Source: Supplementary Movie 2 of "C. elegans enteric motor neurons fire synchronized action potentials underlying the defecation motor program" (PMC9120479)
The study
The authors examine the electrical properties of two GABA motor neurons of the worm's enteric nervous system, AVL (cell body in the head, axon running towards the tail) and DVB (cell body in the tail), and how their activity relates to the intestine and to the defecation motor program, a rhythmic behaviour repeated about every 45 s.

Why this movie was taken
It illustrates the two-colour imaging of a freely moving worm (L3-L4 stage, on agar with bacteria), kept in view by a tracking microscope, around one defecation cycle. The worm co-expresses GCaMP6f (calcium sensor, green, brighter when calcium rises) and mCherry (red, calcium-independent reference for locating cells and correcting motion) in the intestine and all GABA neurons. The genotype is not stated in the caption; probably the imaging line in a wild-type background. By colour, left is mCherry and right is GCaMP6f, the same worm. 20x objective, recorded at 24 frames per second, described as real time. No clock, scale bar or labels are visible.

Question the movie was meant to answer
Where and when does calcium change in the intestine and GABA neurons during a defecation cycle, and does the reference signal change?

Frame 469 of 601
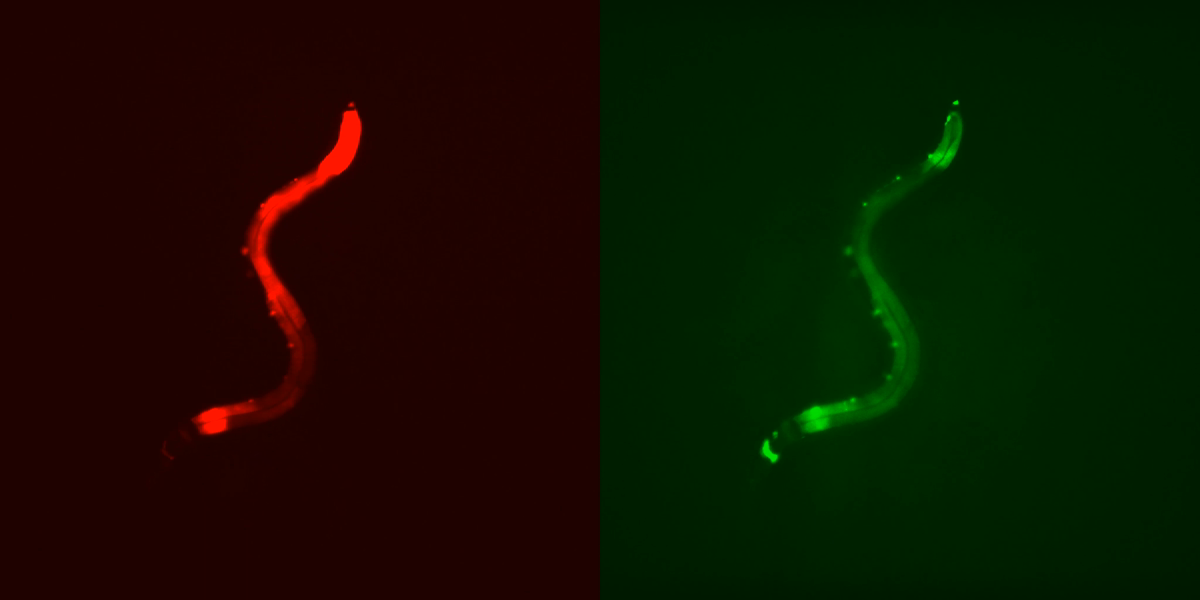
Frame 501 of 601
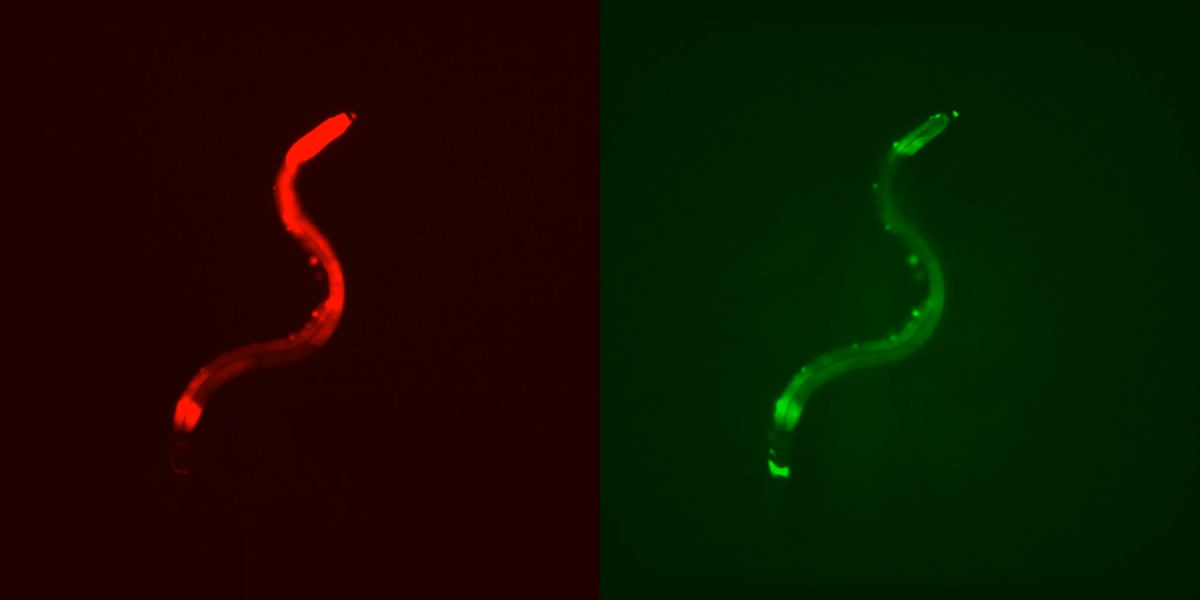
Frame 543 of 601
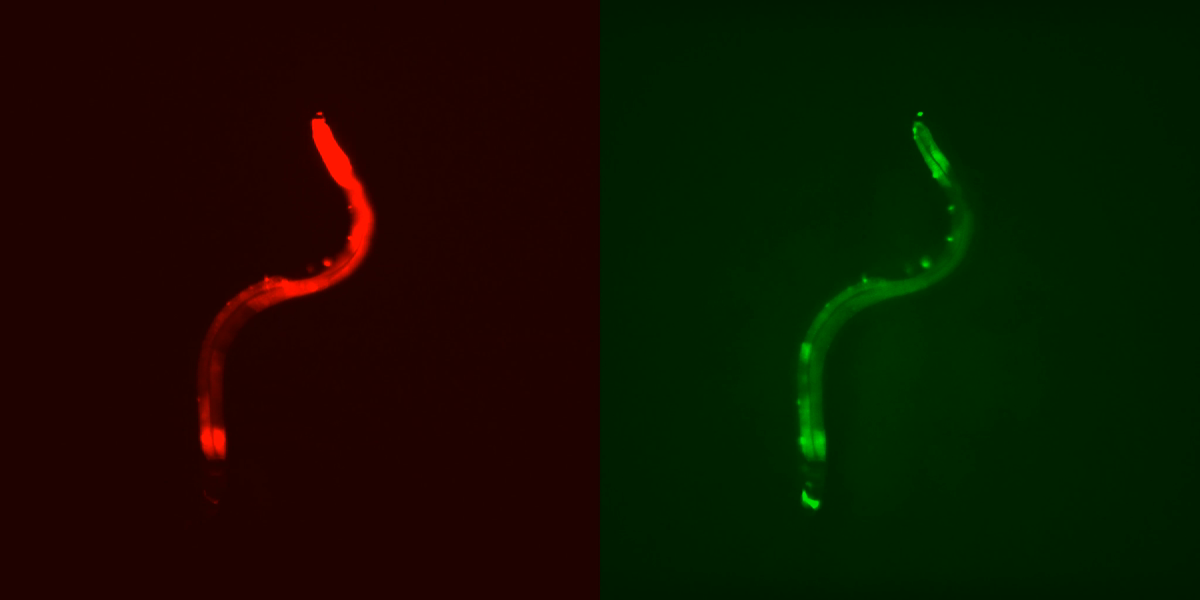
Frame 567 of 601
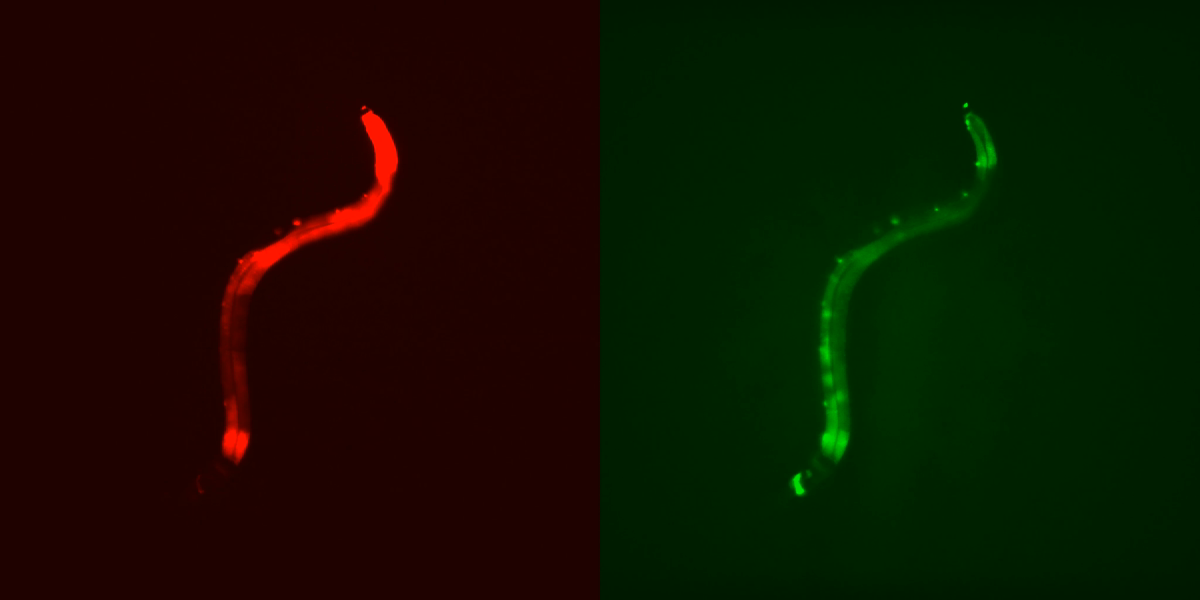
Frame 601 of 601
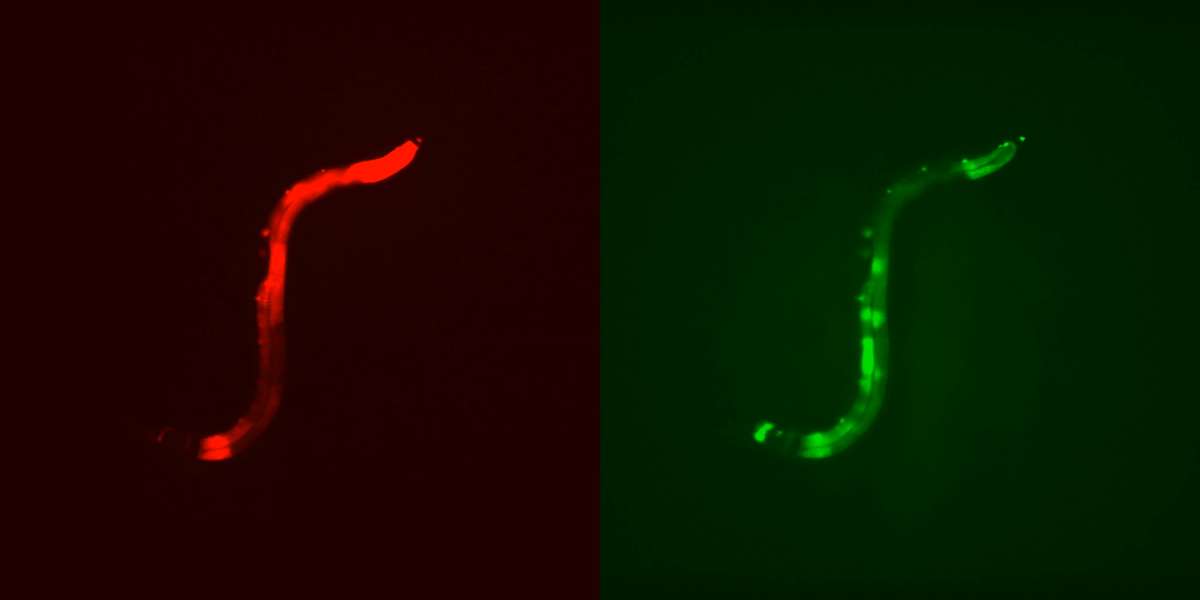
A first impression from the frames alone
Gut calcium patches return about 18 s after the captioned wave, far short of the usual 45 s cycle. From about 21.5 s one patch roughly doubles in GCaMP. More patches follow, and one lengthens into a block, with a pair on both sides of the lumen at mid-gut by the last frame. mCherry does not rise with them. The pattern resembles the patchy stage before the first wave. It could be a failed or 'echo' wave, an early new cycle, or a slow prelude in which cells prime one another before the gut fires as a whole. If it does start a cycle, the period here would be about half the usual one.

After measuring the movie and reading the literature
Worm gut's pre-wave calcium spots reappear early
In one filmed worm, several spots in the front and middle gut brightened with calcium before the whole gut lit up, and about 12 seconds after that wave spots at the same places brightened again, well before the usual 45-second rhythm would predict; the movie ends before showing whether a second wave followed.

The worm gut fires a calcium wave about every 45 s to drive defecation. Late in this 25-s movie, calcium patches reappear in the front and middle gut. I asked whether they are real, what they are, and whether they mean a half-length cycle. That last question cannot be tested: the movie stops before any second wave.

The patches are real. The gut is quiet from about 16 to 21 s. One ventral patch appears at 21.8 s and others join; the last frame shows a long block, a pair across the lumen and a more posterior patch. mCherry does vary with posture, but the GCaMP/mCherry ratio, summed over the body width, still rises strongly. They are most likely gut and not ventral-cord neurons: they outgrow neuron somata and merge, and Movie 1, without GCaMP in D-type neurons, also has patches.

The patches return to the same places. My first test of this failed its mCherry control. On the ratio, the last frame matches the stage at 5.17 s with r = 0.98, against 0.68 for the best shifted map; 6 of 12 return frames and 0 of 6 quiet frames beat every shift. Seven of eight sites re-lit, but the order was not detectably repeated. This is one return in one animal.

The caption at 3 s marks a slow patchy prelude. The whole gut is recruited only at about 8-9.5 s, followed by body shortening and a rise in the head. So the '18 s after the captioned wave' is right arithmetically but misleading: the return is 12-13 s after the true wave. The stated 24 Hz and roughly normal motor delays argue against a sped-up file.

A period near 20 s would follow only if the second prelude kept the first one's pace. The lit area does grow equally fast. Against that, wild-type intervals are about 35-50 s, prelude length differs between the two movies, and Movie 1 has one between-wave flash that fades. An early cycle and local release without a prompt wave are about equally likely.

The paper states an anterior start and plots weak focal signals, including a spot seconds before the wave in 2 of 3 exp-2 examples, but I found no mention of the prelude or its return. Echo cycles and slow mid-gut starts are described in mutants; the classic gut-imaging papers could not be read. Longer two-colour recordings would settle whether such patches always lead to a wave.

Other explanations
1. Sub-threshold release or a long prelude, with the cycle near normal: about 43%. For: fading Movie 1 flash; prelude length varies (about 1 s in Movie 1, at least 9 s in Movie 2); focal pre-wave or between-wave spots in the paper's heatmaps; no interval below about 35 s in S4c. Against: growth still accelerating at the last frame.
2. Failed or echo wave: about 10%. For: echoes known in flr-1, unc-43 and calmodulin-knockdown worms. Against: no decline by frame 601. Genotype unstated.
3. D-type GABA neurons: about 3%. For: they carry GCaMP and the first patch starts at the ventral edge. Against: size, merging, both sides of the lumen.
4. Bending, focus or display artefact: about 3%. For: mCherry boxes do vary with posture, and mCherry maps correlate too. Against: the ratio removes this and the quiet frames fail the test.
5. The same places only look special because expression or optics make them more visible: about 15% for the 'fixed sites' reading, not for the calcium rise. Last-frame map and baseline GCaMP are negatively correlated (-0.54), and removing baseline leaves r = 0.73 (lateral-drift-sensitive map).
6. Wrong time base: about 2%. Methods give 24 Hz. Wave to shortest body is about 2 s, at the long end of S4c, and head-region rise about 4 s after the wave against about 3 s in the text: slightly slow, but a 2.2-fold speed-up would give about 9 s.
7. Blue-light stress: not testable.

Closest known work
Nearest opened: PMC9120479 (source). Same movie; an anterior start is stated and faint focal signals are plotted. Left as new: a long patchy prelude, the same places lighting before the wave and again about 12 s after it, in one animal.
PMC9374441 (opened at passages): very short cycles and 'echo' defecation programmes in flr-1, also credited to unc-43 and calmodulin knockdown. Same: activity soon after a cycle. Differs: mutants; calcium from posterior cells; no patch map in the passages read.
PMC4657007 (opened at passages): wild-type waves start posteriorly; egl-8 waves are slow, arrhythmic and sometimes start mid-intestine; a locomotion change starts 10 s before pBoc. Same: slow mid-gut start, early process. Differs: mutant, no recurring places.
PMC2409367 (opened at passages): cites waves in the opposite direction.
Not read: Espelt 2005 (tried, not available), Nehrke 2008, Teramoto and Iwasaki 2006, Peters 2007. Local release may well be described there.

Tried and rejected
First straightening mis-traced the midline; replaced. First map-similarity test (r = 0.79-0.84) rejected as evidence: the mCherry control also passed. Replaced by a full-width ratio profile with quiet-frame controls. In that test frames 21.33-22.33 s do not pass in the ratio, and 23.00 and 23.67 s miss narrowly (2 and 3 of 59 shifts as good). A repeated ignition order was tested and not supported. A half-length period is not accepted as shown. Some near-identical neighbouring frames in Movie 2, too few to alter timing.

